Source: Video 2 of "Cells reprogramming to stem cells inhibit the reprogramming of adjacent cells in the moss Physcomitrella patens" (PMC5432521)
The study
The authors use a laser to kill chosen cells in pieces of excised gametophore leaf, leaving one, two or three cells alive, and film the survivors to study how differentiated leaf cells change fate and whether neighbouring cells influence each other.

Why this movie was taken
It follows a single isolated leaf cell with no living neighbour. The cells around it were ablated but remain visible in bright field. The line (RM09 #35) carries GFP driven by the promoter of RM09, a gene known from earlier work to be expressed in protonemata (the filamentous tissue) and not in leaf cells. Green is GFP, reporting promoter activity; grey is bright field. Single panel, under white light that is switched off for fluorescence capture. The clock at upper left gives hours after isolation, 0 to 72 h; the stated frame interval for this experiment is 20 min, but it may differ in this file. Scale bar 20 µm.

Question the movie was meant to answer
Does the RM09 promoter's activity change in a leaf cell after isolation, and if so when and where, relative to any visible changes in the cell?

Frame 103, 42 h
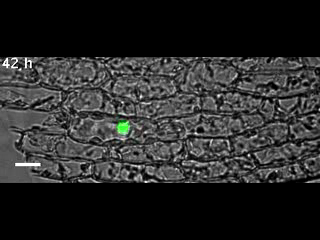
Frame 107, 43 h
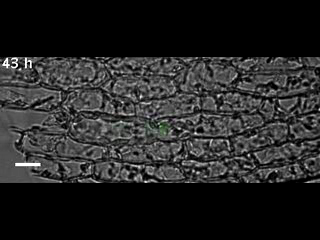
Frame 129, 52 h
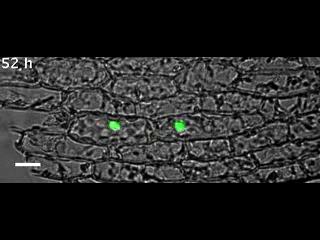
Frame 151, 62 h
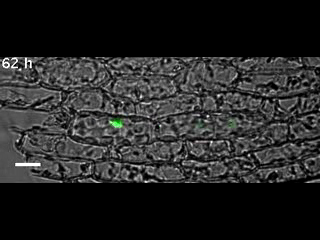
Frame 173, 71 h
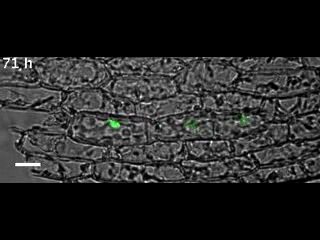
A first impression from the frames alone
The outgrowth may grow inside the walls of dead neighbours instead of over the leaf surface. Seen: from about 40 h, living contents replace the dead neighbour's remnants just beyond the old end wall. The outgrowth takes on nearly the full width of that cell row, a dark remnant shifts a few micrometres ahead of the front before disappearing, and the front narrows and almost stops where the row narrows, nearly 90 µm past the old wall. Inference: this fits intrusive growth through the shared end wall into the emptied cell, with the dead walls acting as a mould. The cell would then need to open or soften a mature cross-wall, and perhaps a second one further along. An outgrowth lying above or below the leaf sheet is not excluded, because the movie is a single projection.

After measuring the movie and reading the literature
Regenerating moss cells can grow inside dead neighbours
In four of six films viewed, the new outgrowth of a surviving moss leaf cell appears to fill the emptied shell of a killed neighbour in the same row, although a supplementary picture shows that other outgrowths cut across the rows instead.

What cannot be tested comes first. These are single bright-field projections, so no hole in a wall is seen, and the cause of any opening is unknown. Wall-stained optical sections would decide both.

A moss leaf is one cell thick. When its neighbours are killed, a survivor turns into a filament-forming stem cell. In this movie the texture of the dead row is replaced from frame 98 along one file for about 94 µm, with a 5 h stall near x=209 px and almost no advance after frame 156. Drift is at most 0.2 px. A dark remnant shifts 2-4 µm and fades. Cross-walls in the invaded row lose much of their pattern (r=0.41-0.57; controls 0.88-0.95), and side walls bow out by 1-2 px.

Four of six movies viewed fit growth inside a dead cell. The outgrowth copies the dead outline in all three movies measured: Video 3 fills 98% of the cell, including its oblique end, and stops there; Video 6 fills 86%; Video 2 is looser, with only 61% of the change strictly inside. Moving the outlines 12 px cuts overlap by a third to a half. Remains are pushed forward in two movies, most clearly in Video 7 with fixed landmarks, though match quality falls to 0.45. In Video 7 the tip also leaves between the side walls of a cut-open cell as a narrower filament. Only Video 2 shows passage beyond the first dead cell.

Some evidence goes the other way. Video 1, with little tissue left, grows freely, and Video 4 cannot tell. Supplementary Fig. 1 shows an outgrowth crossing several rows at 3 days, and Supplementary Fig. 4b one angled off its row. Growth over or under the leaf therefore probably also happens. Wall traces persist in Video 2 at x about 158 and 178.

I put lumen growth at about 80% for these four events and claim no wider group. Active loosening of walls is an inference. Laser damage could have opened them, and an expansin-like gene raised after excision is only a candidate. That the narrowing row stopped the tip is unproven, as a division falls close to the stop.

The paper pictures row-following outgrowths (Figs 1b, 2, 4b, 5) but the passages read do not describe the route. The nearest paper opened shows daughters of root cells filling a wound. What is left as new is a moss tip taking the shape of a dead cell. Searches covered open-access titles and abstracts only, so I rate it a new case of a known kind.

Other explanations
1. Growth over or under the leaf, steered by surface grooves: about 17% for these four events. FOR: single projection; Supplementary Fig. 1 at 3 days shows an outgrowth crossing several rows obliquely, hard to explain by one lumen, and Supplementary Fig. 4b a sharp outgrowth angled off its row, so this route probably exists. AGAINST, in these movies: pushed contents, the copied oblique end in Video 3, exit between cut side walls in Video 7.
2. Old end wall stretched forward as a sheath, with the outgrowth still in the dead lumen (nested in the best explanation; about 15% of it). FOR: no hole seen. AGAINST: 94 µm of extension with a fixed corner remnant at x about 158.
3. Laser damage weakened or holed the walls, so no active opening is needed: about 35%, compatible with lumen growth. Walls look continuous before entry at this resolution, which does not exclude fine damage. Untested.
4. Drift, focus or display artefact: under 3%. Landmarks within 0.2 px, control walls 0.88-0.95.
5. The late stop is due to division or age, not the narrowing row: open. The second division (about f148-152) is close to the stop at f156 (a check and supplied frames).

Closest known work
Nearest opened: PMC6506278 (passages). Arabidopsis root cells beside a laser-killed cell divide and a daughter fills the wound. Same: a live cell takes a dead cell's place. Left as new: a tip-growing moss outgrowth taking a dead cell's outline and pushing its contents, once past the first dead cell.
PMC5432521 (source, opened): same movies; route pictured, not described in the passages read.
PMC6511839 (passages): moss leaf reprogramming; WOX13 genes needed for tip growth; expansin A9-like gene among the top genes at 24 h. A candidate loosening activity only; no invasion shown.
Not opened, search summary only: PMC6167358, flax fibres growing intrusively between neighbours; PMC6900583, review of ablation and patterning.
Tyloses (live cells growing into dead vessels) are the nearest kind from established knowledge; no paper on them was opened.

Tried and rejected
Artefact from drift or splice: rejected.
That all isolated cells take this route: rejected (Video 1; Supplementary Fig. 1).
That old cross-walls vanish entirely: rejected; r=0.41-0.57 and a partial line at x about 178.
Strict confinement in Video 2: not met, 61% inside; the 7 px window and bowed side walls probably add to this.
Row narrowing as the cause of the stop: not shown.
Link to the paper's parallel/perpendicular difference (in my first version): dropped, untested.
Methods: first Video 6 crop missed the row; Video 7 front speed unusable because the whole row decorrelates at once; outlines hand-traced, so IoU depends on my tracing.

